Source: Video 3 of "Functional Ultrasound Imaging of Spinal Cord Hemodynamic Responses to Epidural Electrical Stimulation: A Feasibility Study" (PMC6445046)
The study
The authors expose the lumbar spinal cord of isoflurane-anaesthetised Sprague-Dawley rats (and one swine), stimulate it through epidural wires, and image local blood volume with a 15 MHz ultrasound probe resting on the cord between the electrodes.

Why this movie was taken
It shows one stimulation setting, by its caption 40 Hz, 1.8 V, monopolar (0.5 ms pulses). It is a single lengthwise section; z is depth from the probe, so the dorsal side should be towards the top. Which end is rostral is not labelled. Grey is the power Doppler signal (moving blood); colour overlay is percent blood volume change from baseline, thresholded at twice the baseline fluctuation. No colour bar is shown; red is probably increase, blue decrease. One image per second, clock 0 to 59 s, axes in mm. Printed text gives stimulation status. The stated rat protocol is 30 s baseline, 20 s stimulation, 70 s recovery, so this may be an excerpt.

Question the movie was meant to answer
Does blood volume in the cord change with stimulation, and if so where and when?

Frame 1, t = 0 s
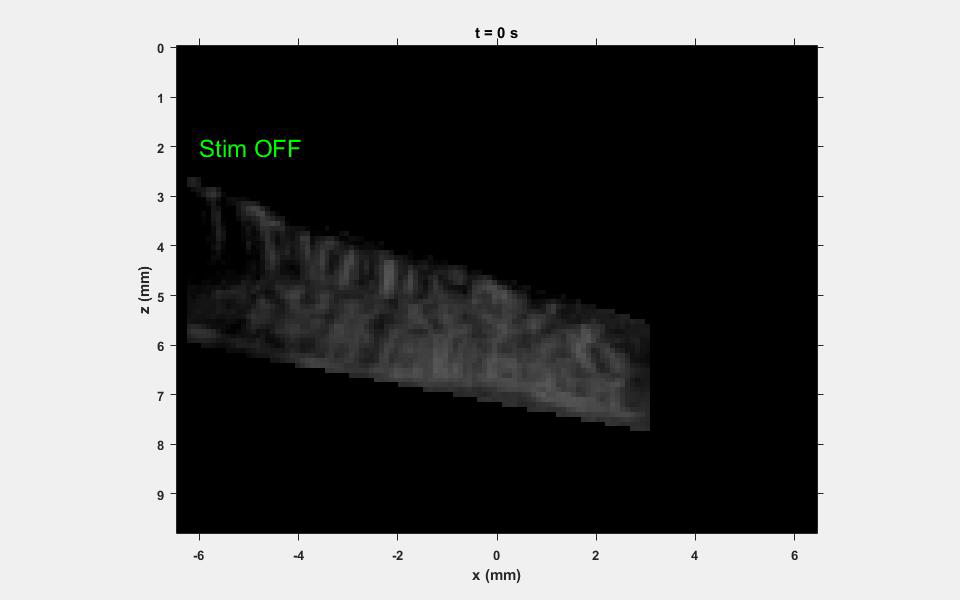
The lumbar cord is at rest: stimulation is off and no region departs from baseline blood volume by more than the threshold, so this frame mainly shows the resting vascular layout. Moving red cells make the contrast, so neurons and glia are seen only through their blood supply. Below the dorsal surface, a row of roughly parallel vessels dives inward across what should be dorsal white matter and dorsal horn. Deeper, they give way to a denser, finer mesh, as expected for capillary-rich grey matter, and a perfused band follows the ventral edge, perhaps part of the anterior spinal supply. In midline sections of rat thoracic cord, the anterior spinal artery and central sulcal arteries are visible, with flow mainly upward in the ventral half and downward in the dorsal half (PMC9023600), but whether this plane is midline is unknown.

Epidural pulses are generally thought to excite large myelinated fibres first, in the dorsal columns and roots, which then drive dorsal horn and deeper circuits through synapses. In other neural tissue, active neurons, interneurons and astrocytes release signals such as nitric oxide, prostaglandins and potassium that relax arteriolar muscle and pericytes, so local blood volume rises over seconds. Rat lumbar cord does couple flow to activity: inhibiting astrocytes cut its flow response to sciatic stimulation by up to 40% without reducing field potentials (PMC10717833). The experiment asks whether direct 40 Hz pulses do this too, and where. Isoflurane dilates vessels and dampens synapses, though that paper cites evidence that it spares spinal coupling; pressure changes or muscle-driven motion could mimic the response.

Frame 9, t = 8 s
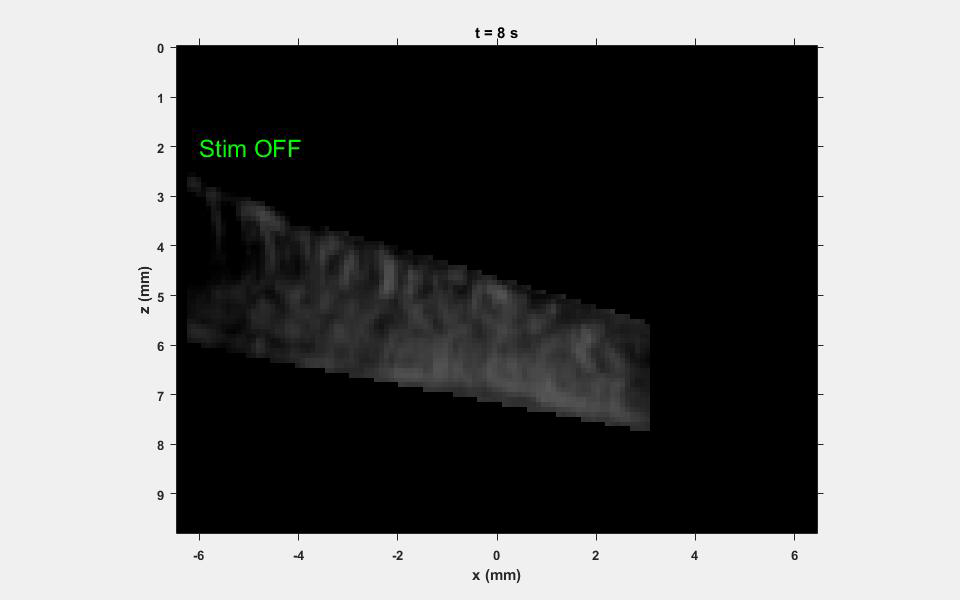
The unstimulated cord shows no sustained change in blood supply over these 8 s: no region is flagged as crossing the response threshold, the displayed Doppler signal averaged over the section stays within about 6%, and the same dorsal penetrating vessels stay perfused in the same places. With no pulses driving the dorsal columns or roots, arteriolar tone is probably set by the anaesthetic, systemic pressure and ongoing background activity. This quiet stretch matters because it is part of the baseline against which any later change will be judged.

It is not perfectly quiet. The deeper end's dorsal edge roughly doubles in raw signal at 4 s and again at 6 s, for one image each, and brightens less at 8 s, when the finer deep mesh looks smeared. Capillary beds would be unlikely to fill and empty that fast without vessel tone changing first, so slight cord movement, probably from breathing, is the better explanation. None of these jumps is flagged, so the response map is probably averaged over time or tolerant of this noisy margin. Brief or marginal changes during stimulation should therefore not be read as neurovascular responses; a sustained, localised rise would be more convincing.

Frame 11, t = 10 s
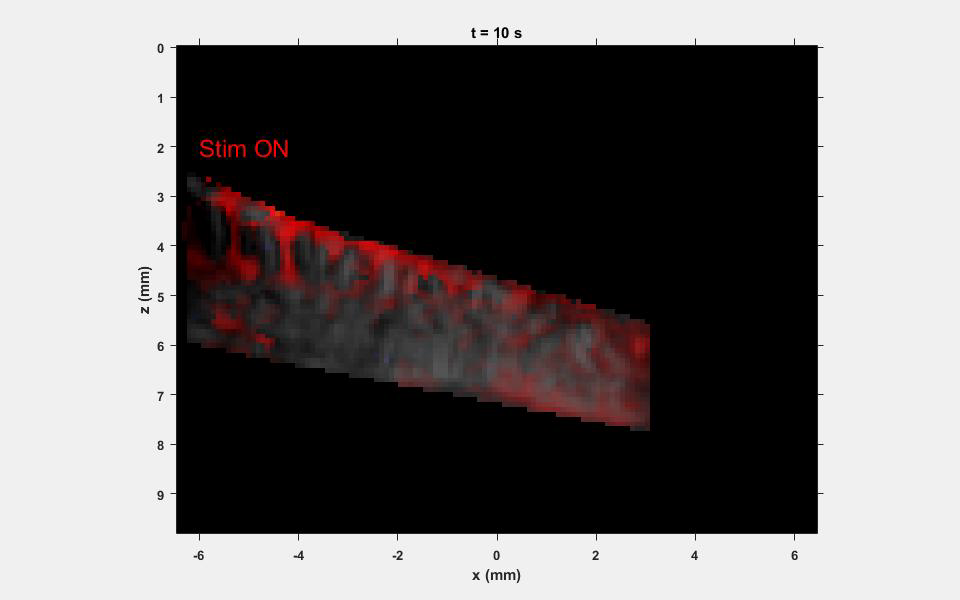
The cord's blood supply begins to rise with stimulation. At 9 s, the first frame marked on, scattered increases line the dorsal surface, with weaker patches elsewhere; by 10 s they cover about half the section and have merged into a nearly continuous dorsal band with branches running inward between the penetrating vessels. Weaker increases occupy the ventral tissue at the deeper end and a small patch of deep tissue at the shallower end, while much of the central grey matter stays below threshold.

This pattern fits pulses recruiting dorsal-column and root fibres near the electrodes, whose synaptic targets probably signal pial and penetrating arterioles to relax. Growth over a second or two resembles early functional hyperaemia in brain, but the true latency is uncertain, because the response map changes more smoothly than the raw Doppler signal and was probably averaged over time.

The apparent onset is fast enough that muscle-driven movement remains a rival, and percent change exaggerates small gains at the poorly perfused margin. However, displaced vessels should leave matching decreases, and only a few faint ones appear. Persistence will help decide.

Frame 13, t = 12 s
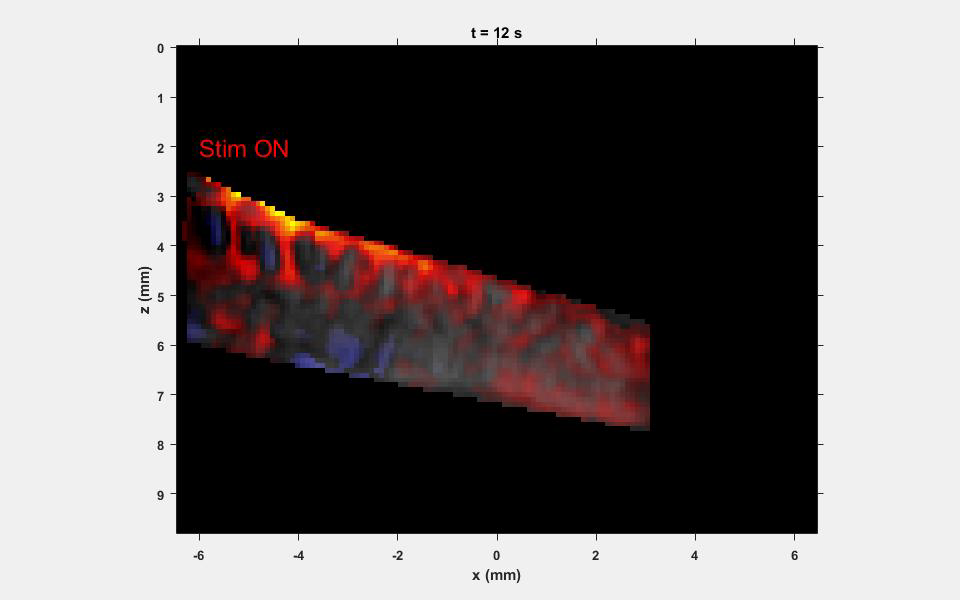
The dorsal blood supply keeps filling as stimulation continues, most strongly along the surface at the shallower end. The increase there climbs in the same places each second, which suits pial and penetrating arterioles relaxing progressively under sustained drive from dorsal fibres and horn circuits. The rise also spreads through the deeper end, dorsally and ventrally.

Opposite it, the ventral cord beneath the strongest dorsal response now loses blood volume: small patches cross threshold at 11 s and nearly double in area by 12 s. Dilating dorsal vessels may be diverting flow, or inhibited ventral circuits may be demanding less; volume alone cannot separate these.

My earlier point about missing decreases now needs softening. Narrow losses have developed on some shallow-end penetrating vessels, beside gains in the gaps between them, as a small sustained displacement would produce. Yet the vessels stay within about 0.05 mm of their resting positions, so any shift within the plane must be very small; movement out of the plane remains possible. Steady growth argues against breathing jitter, but not against a held muscle contraction. The broader dorsal rise is harder to explain by movement alone.

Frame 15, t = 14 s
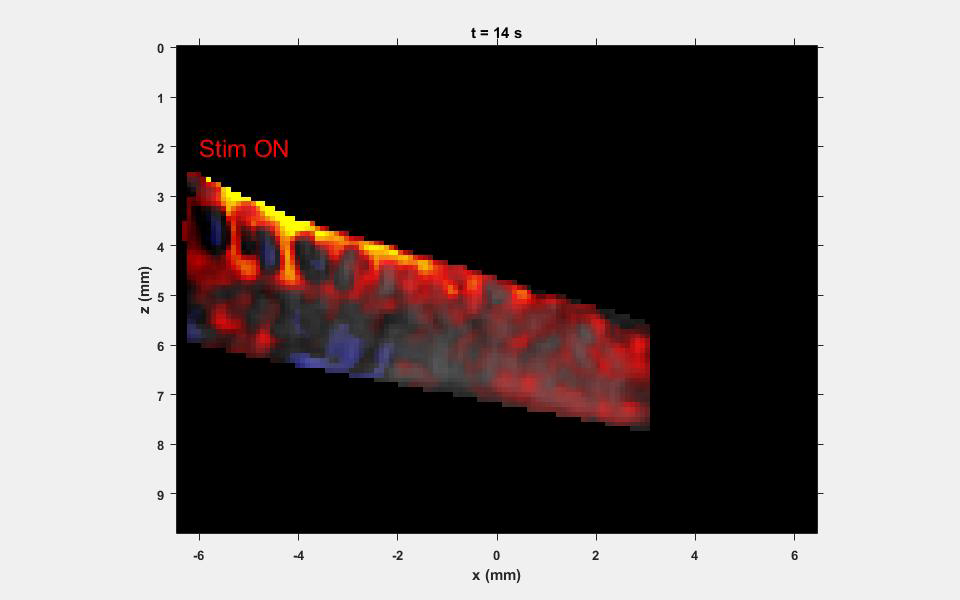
The dorsal cord's blood supply is still filling about 5 s after pulses began, so arterioles have probably not finished relaxing. The strongest gains thicken along the shallower-end surface, extend toward mid-cord, and deepen in the inward branches between penetrating vessels. The deeper end also fills further through much of its depth, as though hyperaemia is reaching the parenchymal mesh. This could be synaptic spread or dilation of shared feeding vessels. A rise in systemic pressure could add to it; in isoflurane-anaesthetised rats, sciatic stimulation raises arterial pressure and cord flow together (PMC10717833). Pressure alone would not explain the opposite ventral change.

That ventral loss grows to about 1.4 square millimetres at 13 s, then shrinks slightly by 14 s while dorsal gain keeps climbing. Simple diversion of flow would more likely make the two grow together, so that explanation weakens a little; reduced local demand remains possible. The narrow losses on penetrating vessels peak at 13 s too and then recede. A small displacement may shape those pairs, but a fixed one should not rise and recede within a second, and it does not readily explain the continuing dorsal rise.

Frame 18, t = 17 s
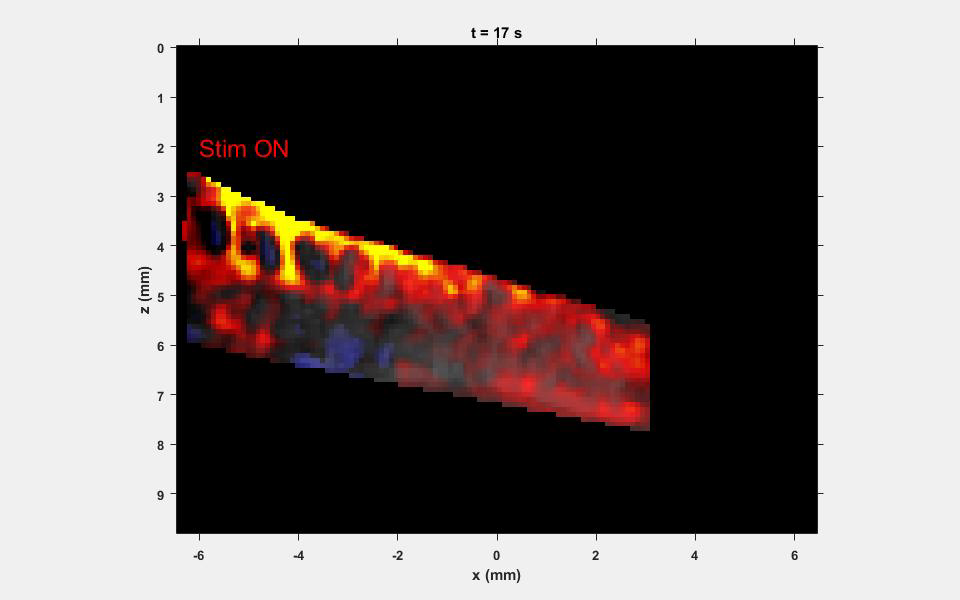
The cord is still gaining blood volume about 8 s into stimulation, and the rise is spreading beyond its dorsal focus. Gains strengthen along the shallower-end surface and its inward branches, suggesting that pial and penetrating arterioles are still relaxing, although the strongest areas probably exceed the display range, so a plateau there could be hidden. The deeper end also keeps filling, most strongly in its dorsal half, and weak gains extend along the ventral margin toward mid-cord by 16 to 17 s. Recruitment through synapses, conducted dilation along shared feeding vessels or a slow pressure rise could each explain this.

The ventral loss trims back at its mid-cord edge by about a sixth at 15 s, then holds while its core persists. The narrow losses on penetrating vessels dip at 15 to 16 s but regain their extent by 17 s, so they are fluctuating rather than fading. A ventral loss that recedes as dorsal gain grows further weakens simple diversion. A broad inflow increase may be offsetting it, with reduced local demand still possible in the remaining core. The fluctuating vessel losses are less informative and may include small movements.

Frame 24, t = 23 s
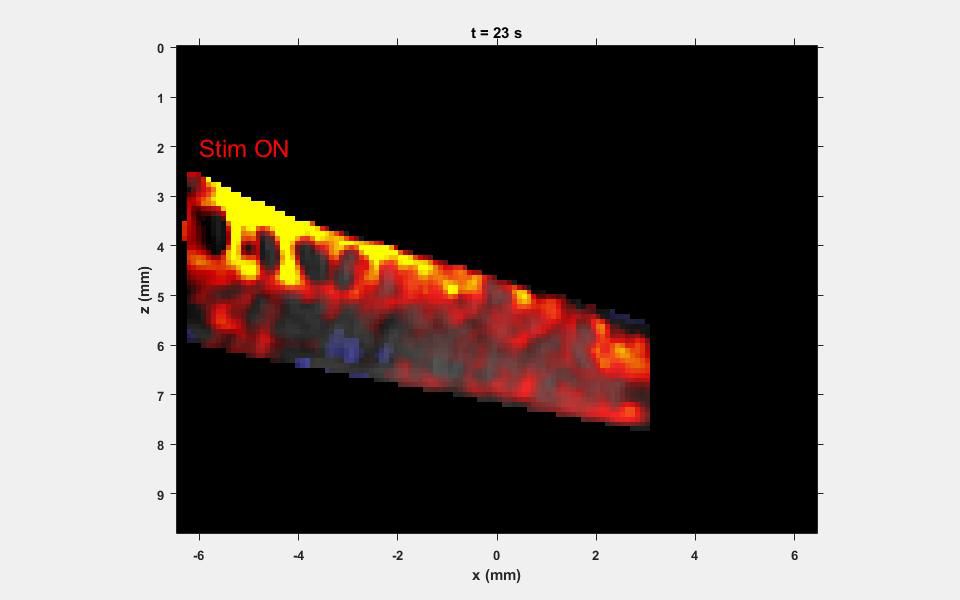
The cord's dorsal vessels are still filling about 14 s into stimulation, more slowly along the shallower-end surface and now also at a second focus. The strongest shallower-end gains thicken beneath the surface and fill in between its inward branches, so sustained 40 Hz drive is probably still relaxing local arterioles, with downstream venules perhaps filling too. The dorsal tissue at the deeper end strengthens steadily into a compact focus of its own. No fading is visible at either, although clipping could hide a plateau or modest adaptation.

Between them the mid-cord dorsal surface levels off, and the ventral margin gains stop growing after about 19 s. Growth at two separated foci but not across the whole section favours local neurovascular control over a still-rising systemic pressure.

The losses on penetrating vessels nearly disappear by 23 s. The ventral loss declines slowly to 22 s, then loses about a third of its area within a second, just as weak gains spread through the interior, faint losses appear on the deeper end's dorsal edge and gains thin along its ventral margin. Such simultaneous changes suggest slight movement or something shared across the section, so this shrinkage need not mean recovered local flow.

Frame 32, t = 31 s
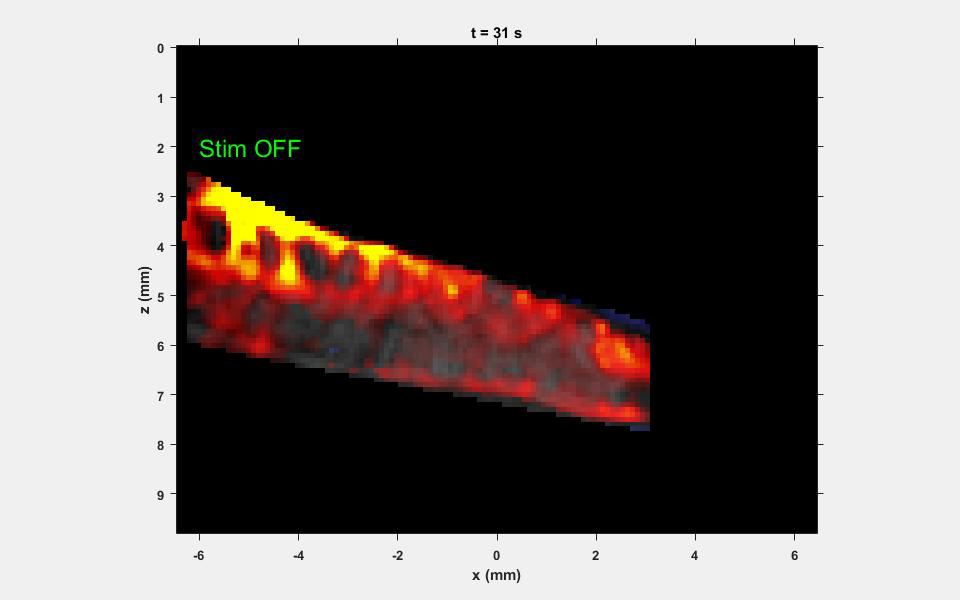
The cord's dorsal hyperaemia outlasts the pulses: stimulation is marked on at 28 s and off from 29 s, yet the dorsal focus stays strongly filled at 31 s. Vasodilator signals and arteriolar relaxation probably take seconds to wind down, and downstream vessels must also drain. The lack of an abrupt collapse argues against electrical artefact or a held muscle contraction as the main source, although time-averaging of the map would soften a sudden drop.

Growth has ended, but not everywhere at once. Mid-cord dorsal gains and the tips of some inward branches weaken from about 26 s, before switch-off. Weak gains instead keep spreading through the interior until 28 to 29 s, and the deeper-end dorsal focus peaks at about 27 s and dims after it. The clipped part of the shallower-end focus begins to contract as the pulses stop. Neural adaptation, vascular relaxation or falling pressure could contribute.

The ventral loss shrinks steadily and vanishes by about 28 s as those interior gains spread, so my movement explanation for its reversal at 23 s now looks incomplete. Recovery during stimulation suggests the deficit was transient, whether from lowered demand or redistribution. Weak losses at the deeper end's dorsal edge meanwhile enlarge, possibly through slight cord movement.

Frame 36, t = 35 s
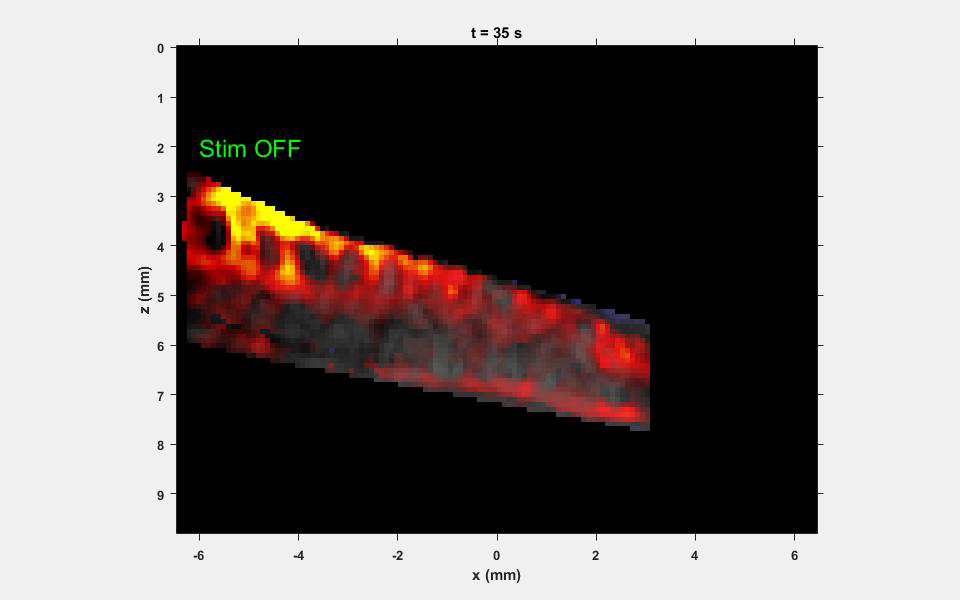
The cord is now returning toward resting blood volume 6 to 7 s after the pulses ended, gradually at its dorsal surface. Arteriolar muscle is probably regaining tone as nitric oxide, potassium and other dilator signals clear, while filled venules drain more slowly. The strongest dorsal gains retreat from their mid-cord end, the inward branches weaken, and from about 33 s a patch just beneath the shallower-end surface drops below the display ceiling, so decline within the clipped core is visible at last.

The surface itself stays strongest. Slow-draining pial veins could explain that, as venous volume lags in brain, but a higher hidden peak would look the same.

Weak gains in the interior and in the shallower-end ventral tissue fade mainly in one step, losing about a third of their strength between 33 and 34 s, while the deeper-end dorsal focus dims. So synchronous a step suggests a shared cause, such as pressure, slight movement or the way the map is averaged, more than local drainage. The ventral margin toward mid-cord fades least, so recovery is uneven, which falling pressure alone fits poorly. The earlier ventral loss does not return, so no undershoot is evident yet.

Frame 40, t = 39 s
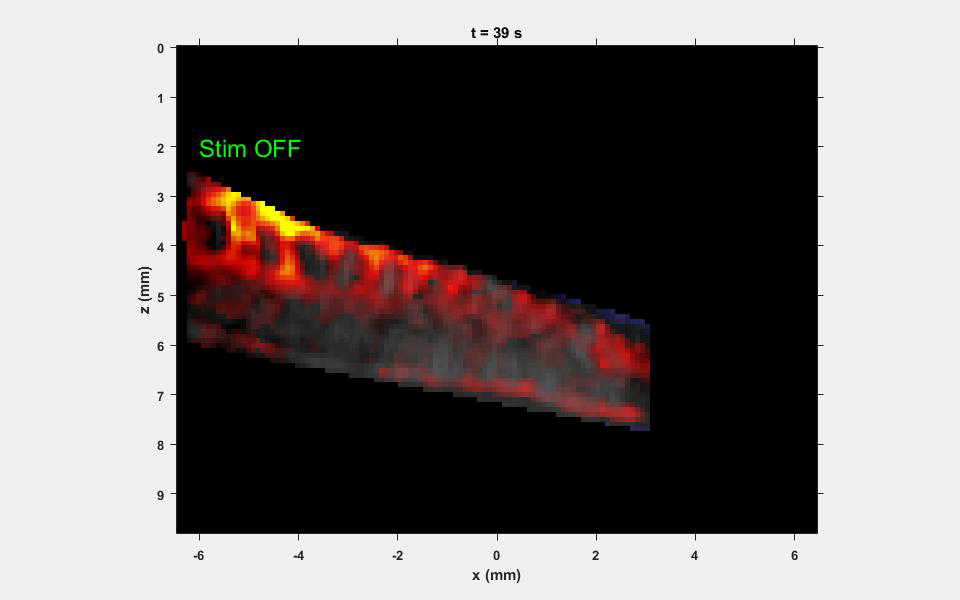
The cord's hyperaemia keeps winding down about 10 s after the pulses ended, and the decline now reaches nearly every responding region. The dorsal surface at the shallower end loses strength from both ends of its clipped strip and from below, and the patch just beneath it falls further. Mid-cord dorsal gains and inward branches weaken in place, as expected if arterioles are regaining tone while filled vessels drain.

The ventral margin, which changed least before, now dims too, and weak gains in the central tissue thin out. Its later start could mean slower drainage or a late fall in shared inflow or pressure. The surface still outlasts the tissue below, but a higher starting peak remains as likely as venous lag.

Slight losses along the deeper end's edges persist and extend a little despite the pulses being off, so a held stimulation-driven contraction is unlikely to be maintaining them. A fixed shift of cord or probe should not keep enlarging them either, and the vessels stay within about 0.05 mm of their resting positions. Fading hyperaemia may be unmasking a slow change at these weakly perfused margins. No broader undershoot appears.

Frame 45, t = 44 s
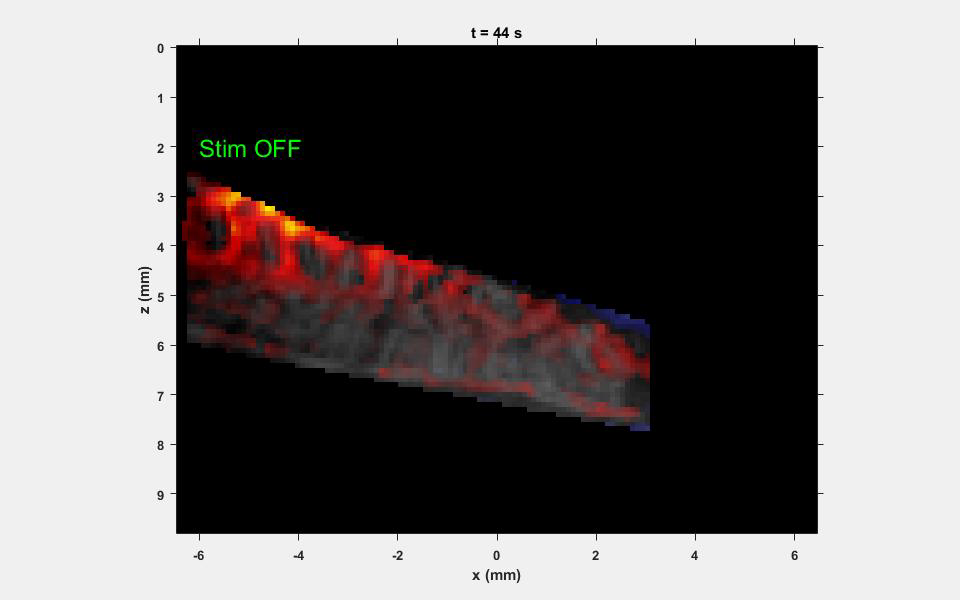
The cord's vessels are still emptying toward rest about 15 s after the pulses ended, yet the dorsal focus remains well above baseline. Arteriolar tone is probably recovering slowly while venules and pial veins drain. The clipped strip along the shallower-end surface shrinks and breaks into a few small peaks, at least two of them above inward branches, so the highest remaining gains may mark where surface vessels connect with the parenchyma. Their identity as arterioles or veins cannot be told from volume.

The inward branches dim together, and the mid-cord dorsal tissue loses its gains in patches. Deeper-end tissue and the ventral margin also fade, leaving thin remnants. This ordering mostly follows how strongly each region had filled, so a higher starting peak explains the persistent surface as simply as venous lag.

Losses along the deeper end's dorsal edge extend at 41 s, from about a third to half of that edge, with faint ones ventrally, then hold. Confined to weakly perfused margins, they are poor evidence for an undershoot. The vessels have not measurably moved, so any displacement must be very small or out of the plane, and fading hyperaemia may simply be unmasking the losses.

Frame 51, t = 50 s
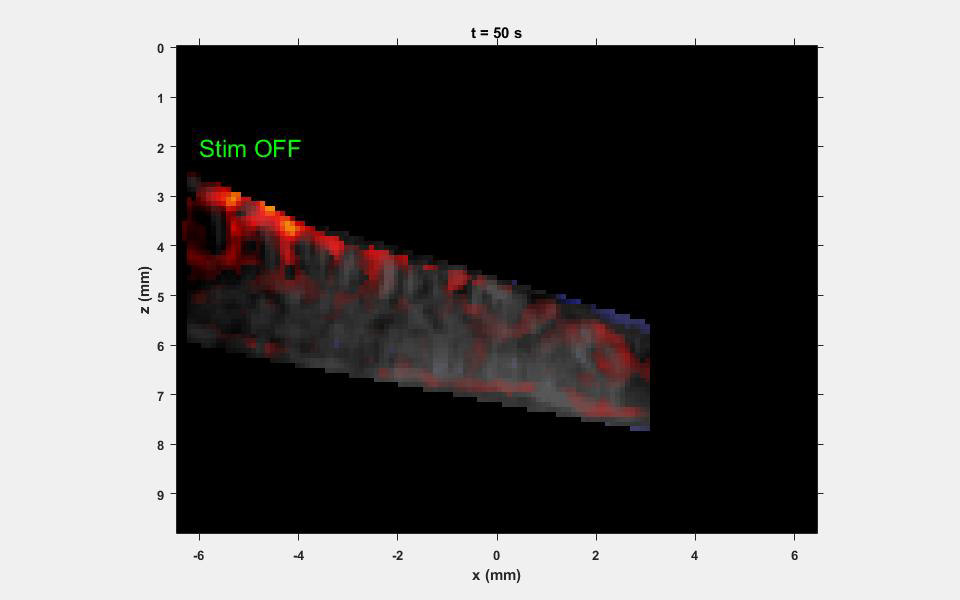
The cord's blood supply is still settling about 21 s after the pulses ended, and the tissue is now emptying faster than the surface. Weak gains in the interior nearly vanish in one step between 46 and 47 s; those in the dorsal tissue below the focus keep thinning afterwards, leaving separate inward branches, and mid-cord dorsal gains break into isolated patches. Arteriolar tone is probably nearly restored across much of the parenchyma, so fewer capillaries and small vessels remain overfilled. The single-second step, though, suggests that a shared influence such as pressure, movement or map averaging sharpened the loss.

The surface peaks at the shallower end drop mostly in the first three seconds, then change little on average. A higher starting peak alone explains that slowing less well than I suggested at 44 s. Slow-draining pial veins, or persistent dilation of surface arteries, become somewhat more likely.

The ventral margin and a curved strand at the deeper end also hold weak gains, perhaps in larger vessels with similar slow recovery. The few central losses flicker in and out, and the deeper-end dorsal-edge losses fluctuate without spreading, so there is still no convincing undershoot.

